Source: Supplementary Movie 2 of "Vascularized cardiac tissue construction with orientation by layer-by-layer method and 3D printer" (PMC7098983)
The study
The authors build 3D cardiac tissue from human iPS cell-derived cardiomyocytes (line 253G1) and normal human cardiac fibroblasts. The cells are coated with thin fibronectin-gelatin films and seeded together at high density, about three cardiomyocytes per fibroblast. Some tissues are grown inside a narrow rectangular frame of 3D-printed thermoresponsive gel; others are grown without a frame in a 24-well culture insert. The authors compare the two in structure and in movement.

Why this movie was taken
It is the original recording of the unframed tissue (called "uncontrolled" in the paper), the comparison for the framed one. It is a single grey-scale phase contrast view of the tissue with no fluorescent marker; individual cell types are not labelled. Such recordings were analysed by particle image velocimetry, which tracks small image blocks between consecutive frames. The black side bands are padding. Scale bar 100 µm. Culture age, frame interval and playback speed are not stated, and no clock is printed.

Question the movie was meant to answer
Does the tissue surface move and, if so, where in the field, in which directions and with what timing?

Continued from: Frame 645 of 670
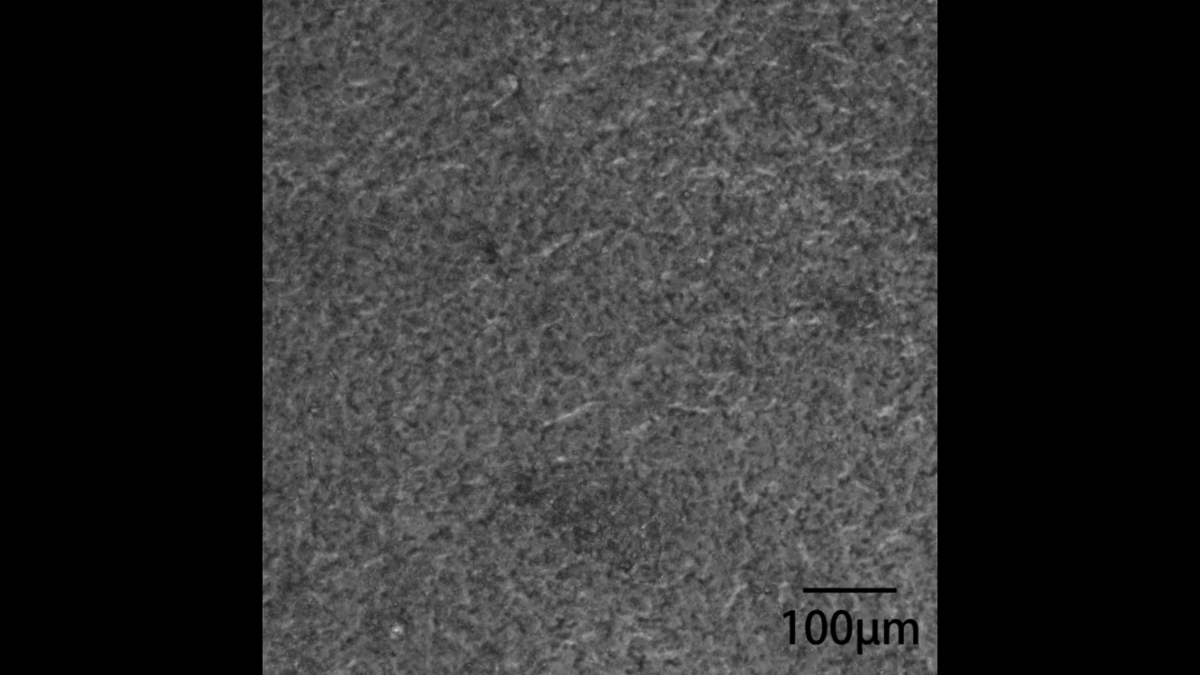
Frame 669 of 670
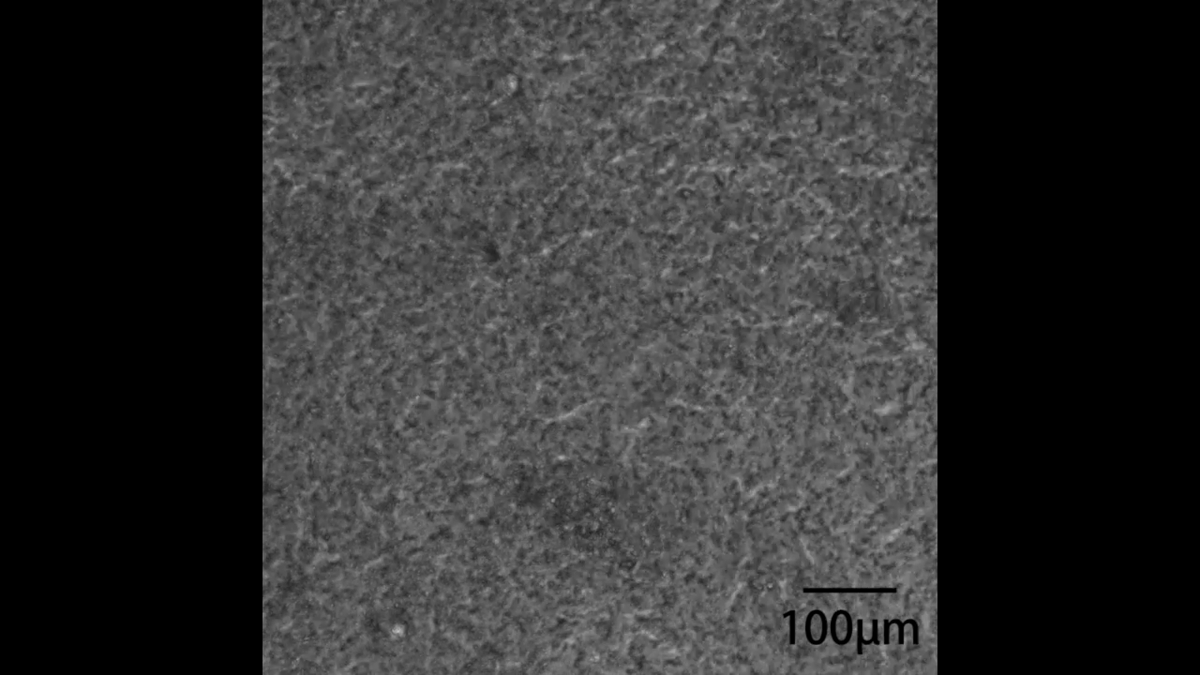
The cardiomyocytes start a twelfth contraction, and the recording ends before they relax. The tissue stays at rest through frame 661, is well displaced by frame 665 and fully so by frame 669. The right side again shifts 2–4 µm toward the top of the field, and the long central streaks move far less.

Eleven complete cycles average 57–58 frames, so spontaneous pacing has been regular throughout, although frames cannot be converted to beats per minute. Shortening takes about six frames from the last resting frame to near its maximum, consistent with rapid calcium-triggered contraction. The last displacement is as large as the first, so force has not visibly faded.

The left side takes part in the same beat: it moves by half a micrometre to one micrometre in other directions, and its contrast changes, so the surface there probably also rises or dips through focus. Small lateral displacement therefore does not mean that the left is inactive. The movie supports a repeatable but uneven pull, without showing where excitation begins or which cells generate most force.

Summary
Coupled cardiomyocytes contract spontaneously, pull the surrounding matrix and fibroblasts with them, and then let the tissue spring back. In such tissues, calcium entry and release drive sarcomere shortening, and calcium removal allows relaxation; neither is imaged here.

Twelve contractions begin, near frames 28, 84, 142, 201, 260, 318, 374, 430, 488, 545, 604 and 663; the last is cut off. Onsets are about 56–59 frames apart, and each displaced state lasts about 12–13 frames, a little over a fifth of the cycle, followed by a slow tail of relaxation. Resting positions stay within about half a micrometre throughout, and that small change is the same everywhere, so it is drift, not strain. The size of the shift does not fade. Regular timing fits one stable pacemaker that drives well-coupled cells, although the movie shows neither the pacemaker nor the coupling.

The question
The surface moves, repeatedly and reversibly. The upper right moves most, typically 2.4 µm and up to about 4 µm, toward the top of the field. The lower right follows the same way by about 0.8 µm. The left moves 0.5–0.6 µm in mixed directions: the upper left goes up and outward, the lower left down and inward. The central streaks shift less than 1 µm. This map is nearly identical in all twelve beats.

The movie therefore answers where, in which directions and with what rhythm in frames. The frame interval is not stated, so beat rate and speed remain unknown. Cell types, calcium and the site of excitation are not visible.

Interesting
First, the field as a whole does not shorten: fitted across it, length changes by no more than about 0.2% in either direction at the peak of a beat. Some patches draw together while the band between the centre and upper right is stretched, by roughly a percent. The pulls thus largely cancel, or are held by anchorage, and active cells outside the field may supply the strongest one. In the paper's recording of the framed tissue, tissue on opposite sides of the field instead moves toward a common line, by up to about 10 µm, a shortening of about 2%. That fits the idea that a frame helps cells pull together, but it is one recording of each. Wider-field velocimetry with staining for sarcomere direction would test it.

Second, the motion does not start everywhere in step. The lower left is well on its way while the upper middle has barely moved, and the central streaks first give slightly toward the right before settling the other way. These differences span only a few frames and fractions of a micrometre, so I am confident of the pattern but not of its cause. In similar cell sheets excitation travels at about 0.2 m/s (PMC7511828), which would cross this field in a few milliseconds, so a mechanical tug-of-war is more likely than slow conduction unless the camera was very fast. In other monolayers, nearly synchronous excitation still gives multiphasic motion where adhesion to a stiff support is uneven (PMC9299844). Voltage or calcium mapping at high speed would separate these.

Third, the rounded body in the upper left fades until about frame 310, then brightens again in a different shape, while its neighbours keep their pattern. A loose cell rolling, spreading or dying could explain it; a field-wide focus change would not. A viability dye and longer recording would help.

